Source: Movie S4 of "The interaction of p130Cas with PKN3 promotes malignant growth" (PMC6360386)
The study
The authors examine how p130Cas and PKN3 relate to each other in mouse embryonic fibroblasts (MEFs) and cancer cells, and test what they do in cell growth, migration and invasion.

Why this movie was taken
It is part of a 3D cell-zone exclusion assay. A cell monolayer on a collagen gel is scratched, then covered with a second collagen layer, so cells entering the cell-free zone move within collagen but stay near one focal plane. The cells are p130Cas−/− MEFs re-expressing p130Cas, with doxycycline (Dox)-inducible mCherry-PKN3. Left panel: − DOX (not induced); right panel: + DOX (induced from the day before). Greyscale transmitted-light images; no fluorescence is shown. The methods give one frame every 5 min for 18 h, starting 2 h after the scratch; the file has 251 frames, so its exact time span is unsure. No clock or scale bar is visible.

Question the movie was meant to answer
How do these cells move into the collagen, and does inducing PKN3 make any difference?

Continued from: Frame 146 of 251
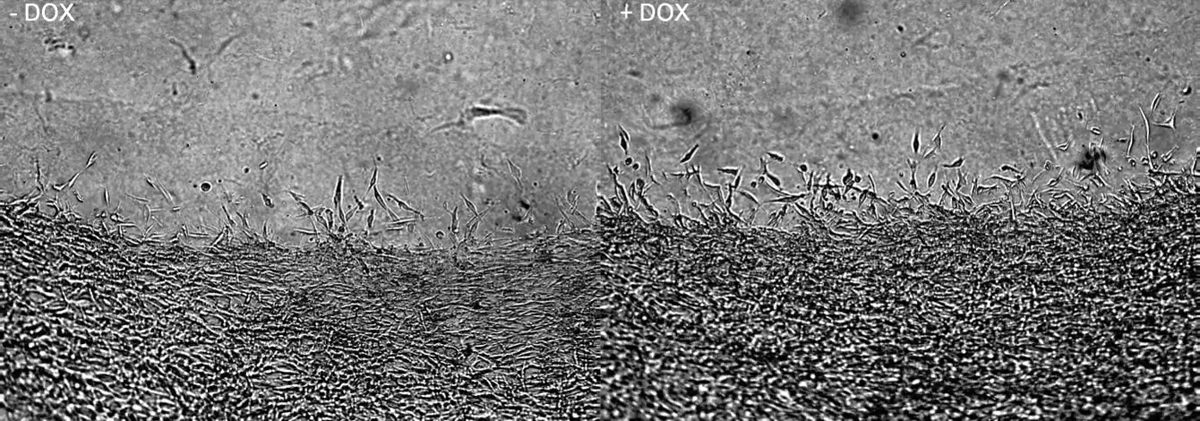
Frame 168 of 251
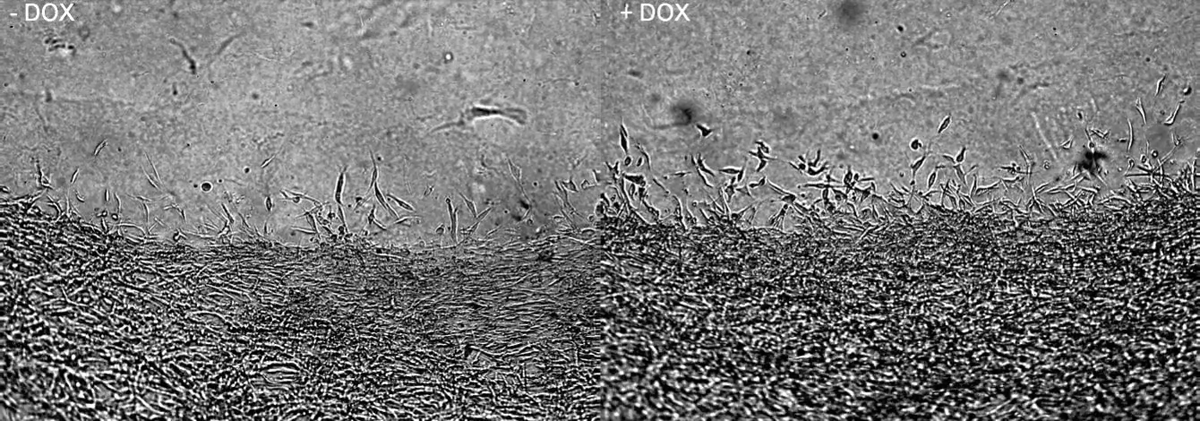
Cells with induced PKN3 continue to advance individually, and over roughly 110 minutes at the stated rate some leaders break away from their neighbours. Near the low end, one spindle keeps moving outward through the interval and, in its second half, shortens into a dark, compact, angular cell clearly ahead of the band. Its trailing adhesions probably let go, so contraction could pull the rear forward. Farther along, the paired tall spindles diverge: one moves outward as a spindle while the other rounds up almost in place, from lost adhesion or perhaps entry into mitosis. No division is visible. The multi-armed shape at the high end gives way to slimmer bodies farther out, as if one direction has won. Behind the leaders, cells still on the margin send fine processes into the vacated matrix, keeping up the supply of invaders.

Uninduced cells mostly hold their tall spindles in the old cluster, and another thickens beside it. On the far flank, the leading spindle moves on and the strand to the cell behind disappears, so the two now lie in the gel as separate cells. The gap in outward reach has nevertheless widened, supporting faster or more frequent entry with PKN3, though these are single fields with different starting edges.

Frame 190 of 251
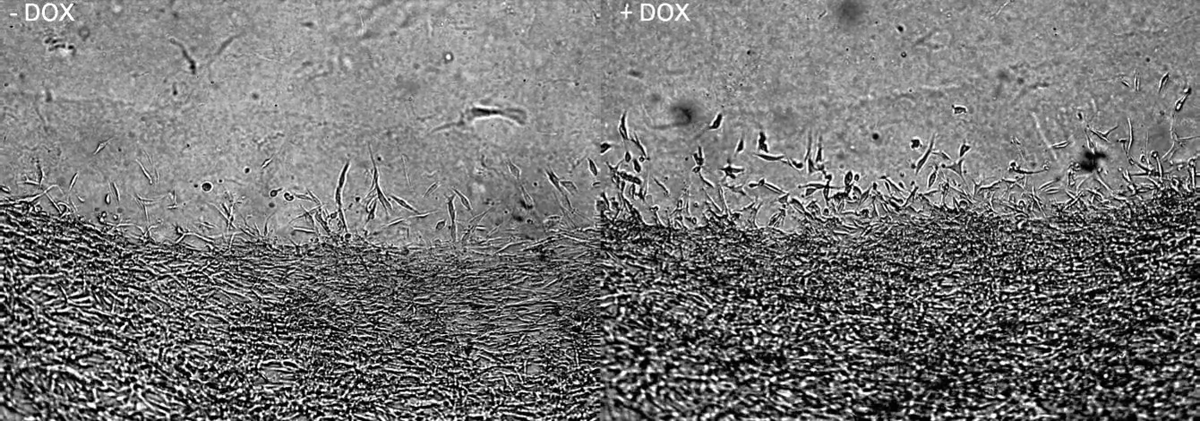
Induced cells are now spreading their invading band by cycles of stretching and shortening, with only modest net advance over about 110 minutes at the stated rate. The dark, angular leader near the low end first draws out into a curved spindle, keeps that shape for much of the interval, then shortens and points outward slightly farther into the gel. Probably its front grips new fibrils early and its rear releases late. The outward-moving spindle of the earlier pair advances too, but becomes compact. Its rounded partner stays dark, compact and in place to the end, growing only a scalloped outline, while the elongated cell close behind it is a different one. It has now stayed compact for over two hours without splitting, which makes an ordinary mitosis less likely than lost adhesion or injury. Behind them, some sideways-linked cells are replaced by upright spindles, suggesting they separate and turn into the matrix.

Uninduced cells keep their tall spindles almost in place, though rods on both flanks lengthen or shift a little, and beside the old cluster two neighbouring cells shorten into compact bodies. Most cells in both populations remain elongated, so the result still fits PKN3 increasing the extent of mesenchymal invasion, with the unequal starting margins unresolved.

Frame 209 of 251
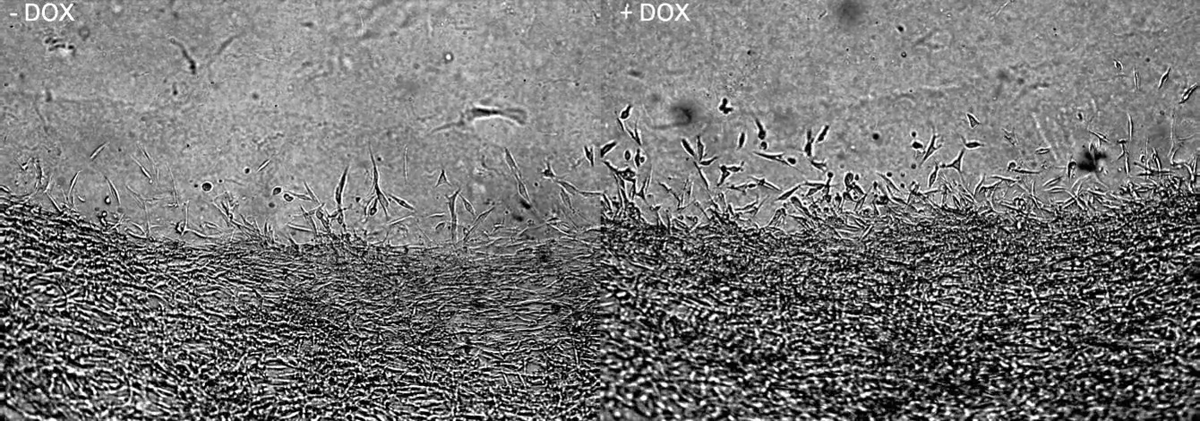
Induced cells are still invading as individuals, but over roughly 95 minutes at the stated rate they spend much of their effort reshaping and reorienting. The low-end leader moves a little outward as a compact body, then ends with a lobed, splayed outline, probably testing new fibrils before it stretches again. The compact spindle beside it elongates and shifts slightly inward to the gel, and two neighbouring spindles farther along also gain ground. Movement is not always outward: one detached cell ahead of the middle slides sideways and slightly back while becoming triangular, and another below it opens into a multi-armed star. With the sheet no longer alongside to bias polarity, competing adhesions may redirect these cells.

Uninduced cells in the old cluster still hold place, but on the flank a dark-bodied cell advances, trailing a long tail, as expected if its rear adhesions release late. Induced invaders remain more numerous and farther out, so the evidence still favours greater extent of mesenchymal entry with PKN3, in one field each.

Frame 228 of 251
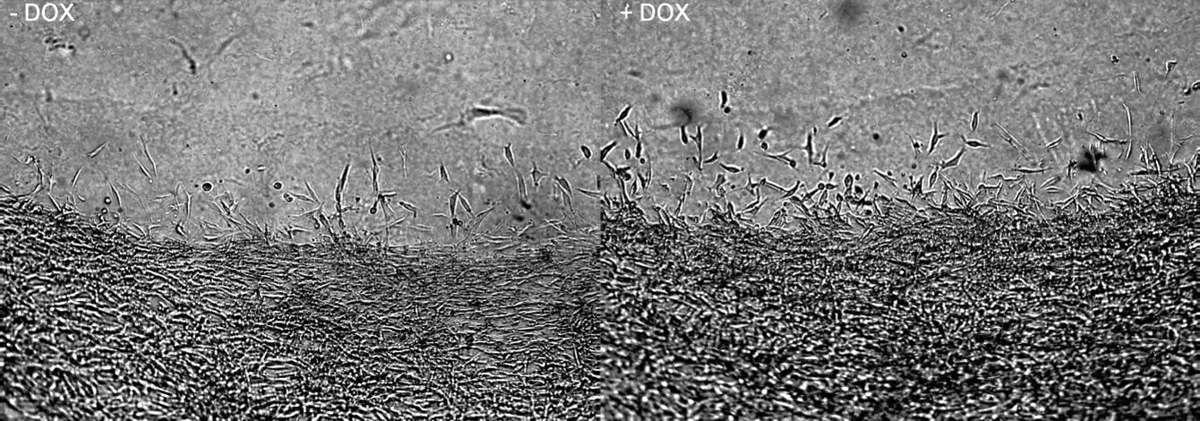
Induced cells keep invading one by one, and several leaders now return from branched, searching shapes to spindles over roughly 95 minutes at the stated rate. The lobed low-end leader draws out into a spindle pointing into the gel but gains little ground, and its side lobe becomes a small round body that stays behind without moving. This looks like a rear or side part torn off where adhesion failed to release, although a separate rounded cell cannot be excluded. The triangular cell ahead of the middle slims almost in place. Probably one protrusion has won the best fibril grip and contraction has withdrawn the others, resetting polarity before the next pull. One of the neighbouring spindles moves outward early, then slows as it turns oblique to the front. The long-rounded cell shrinks to a small dark centre with thin spikes, more like a failing cell than one re-spreading. Along the far slope, rods cross and rearrange while the sheet behind gains little ground.

Uninduced cells remain active too: a tall spindle in the old cluster becomes more branched without leaving, and a flank cell shortens and thickens, as if its rear were being drawn up. Induced cells still reach farther and in greater numbers, but the fronts separate little more here, so PKN3 still appears to change the extent of mesenchymal entry rather than its mode.

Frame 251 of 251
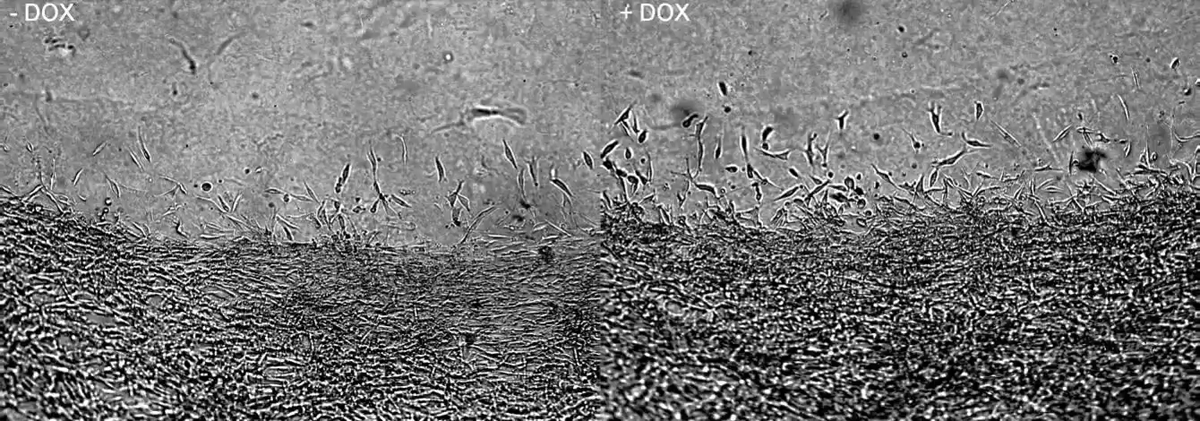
Induced cells end the movie still cycling between spread, stretched and compact shapes, with small, uneven outward gains over roughly 115 minutes at the stated rate. The low-end leader moves slightly outward and shortens, probably as its rear releases, and leaves the small round body behind. Of the spindles farther along, one stops, hooks over and branches into three arms almost in place, another gives up its old rear and splits its front into short arms, and the slimmed cell ahead of the middle shortens but gains a little ground. Nearer the sheet, a multi-armed cell draws out into a bent spindle.

On the uninduced flank, one cell condenses its body ahead of a long tail with little advance. Nearby, a slender invader divides: within about 15 minutes it retracts into a sphere, shows two equal round bodies some 20 minutes later, and these part and begin to elongate again. Invaders can therefore proliferate within the gel, and division as well as entry can add to their number.

By the end, both populations invade as elongated individuals ahead of nearly stationary sheets, but induced invaders are about twice as numerous far from the margin and reach farther. PKN3 probably increases the extent of mesenchymal invasion without changing its mode; unequal starting edges and single fields prevent proof.

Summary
These fibroblasts invade as individuals: they probe collagen, anchor long protrusions, then draw the body forward, probably by actomyosin contraction. p130Cas at integrin adhesions could support protrusion through Crk, DOCK180 and Rac (PMC2553404). PKN3, a Rho-family effector acting downstream of PI3K in cancer cells and reported to bind p130Cas (PMC7594087), may tune this system, but neither protein's activity is visible. Times assume 5 min per frame from the movie's start; the total, about 21 h, exceeds the stated 18 h.

For about 1.5 h both margins stay put, with only local probing. By 2.4 h (frame 30) lasting spikes line parts of both fronts, and the first small bodies come free at about 2.5 h with induction and 3 h without. From about 3 to 6 h spikes grow and branch, much more widely along the induced front. By 7.4 h (frame 90) induced cells form a loose invading band, while uninduced entry is sparser. By 13.9 h (frame 168) induced leaders lie well ahead. They then alternate stretching, shortening and re-branching, with uneven gains. By the end both populations have scattered invaders ahead of nearly stationary sheets.

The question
The movie answers partly. It shows the mode clearly: in both populations, cells enter collagen mainly as separate, elongated, mesenchymal-looking cells that protrude, anchor and pull, rather than as an advancing sheet (frames 30, 90, 168 and 251). Induction is accompanied by more invaders. Induced cells cover by frame 61 as much gel as uninduced cells do only around frame 110 to 115; at the end they cover about twice as much, with about twice as many cells far ahead (roughly 23 to 26 against 9 to 14). The earliest escapes are nearly simultaneous, and at frame 90 the farthest cell of each population is equally far out; induced leaders reach clearly farther only later (frames 168 and 251).

The companion movie of p130Cas-null cells (Movie S5) acts as a control. There, doxycycline brings no earlier entry and no more far-reaching cells, although cover is up to about 1.7 times greater at the end. This makes a general effect of doxycycline unlikely and suggests that PKN3 promotes invasion mainly when p130Cas is present. It does not prove it: each condition is one field, starting edges and contrast differ, and PKN3 is unseen.

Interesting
A patch of rounded cells behind the uninduced margin elongates parallel to the edge, starting by about frame 20 to 40 and levelling off near frame 128, while invaders point outward. The neighbouring sheet was already aligned this way, so the patch probably re-spreads after the scratch and catches up. The induced sheet becomes only weakly aligned. Edge-parallel order may limit escape, or slow recovery of these cells may itself delay invasion here. Confidence is high for the alignment, low for its effect on invasion. Matching edges for recovery, or cutting the margin with a laser, would test this.

Several invaders leave small round bodies behind as they move, for example the induced low-end leader around frames 100 and 223. Rear parts may tear off where adhesions fail to release, but small rounded cells could look alike. Confidence is moderate for the bodies, low for their origin. Membrane and histone markers would show whether they contain nuclei, and paxillin imaging whether they sit on old adhesions.

Rounding has more than one meaning. One uninduced invader rounds, splits and re-elongates within about an hour (frames 231 to 247), a clear division. Induced cells instead stay round for two hours or more without splitting: one re-elongates (frames 112 to 144), another shrinks to a spiky remnant (frames 162 to 228). Lost adhesion or injury fits these better than mitosis. Confidence is high for the division, moderate for the contrast. A histone marker and blocking proliferation would show whether division adds to invader number.

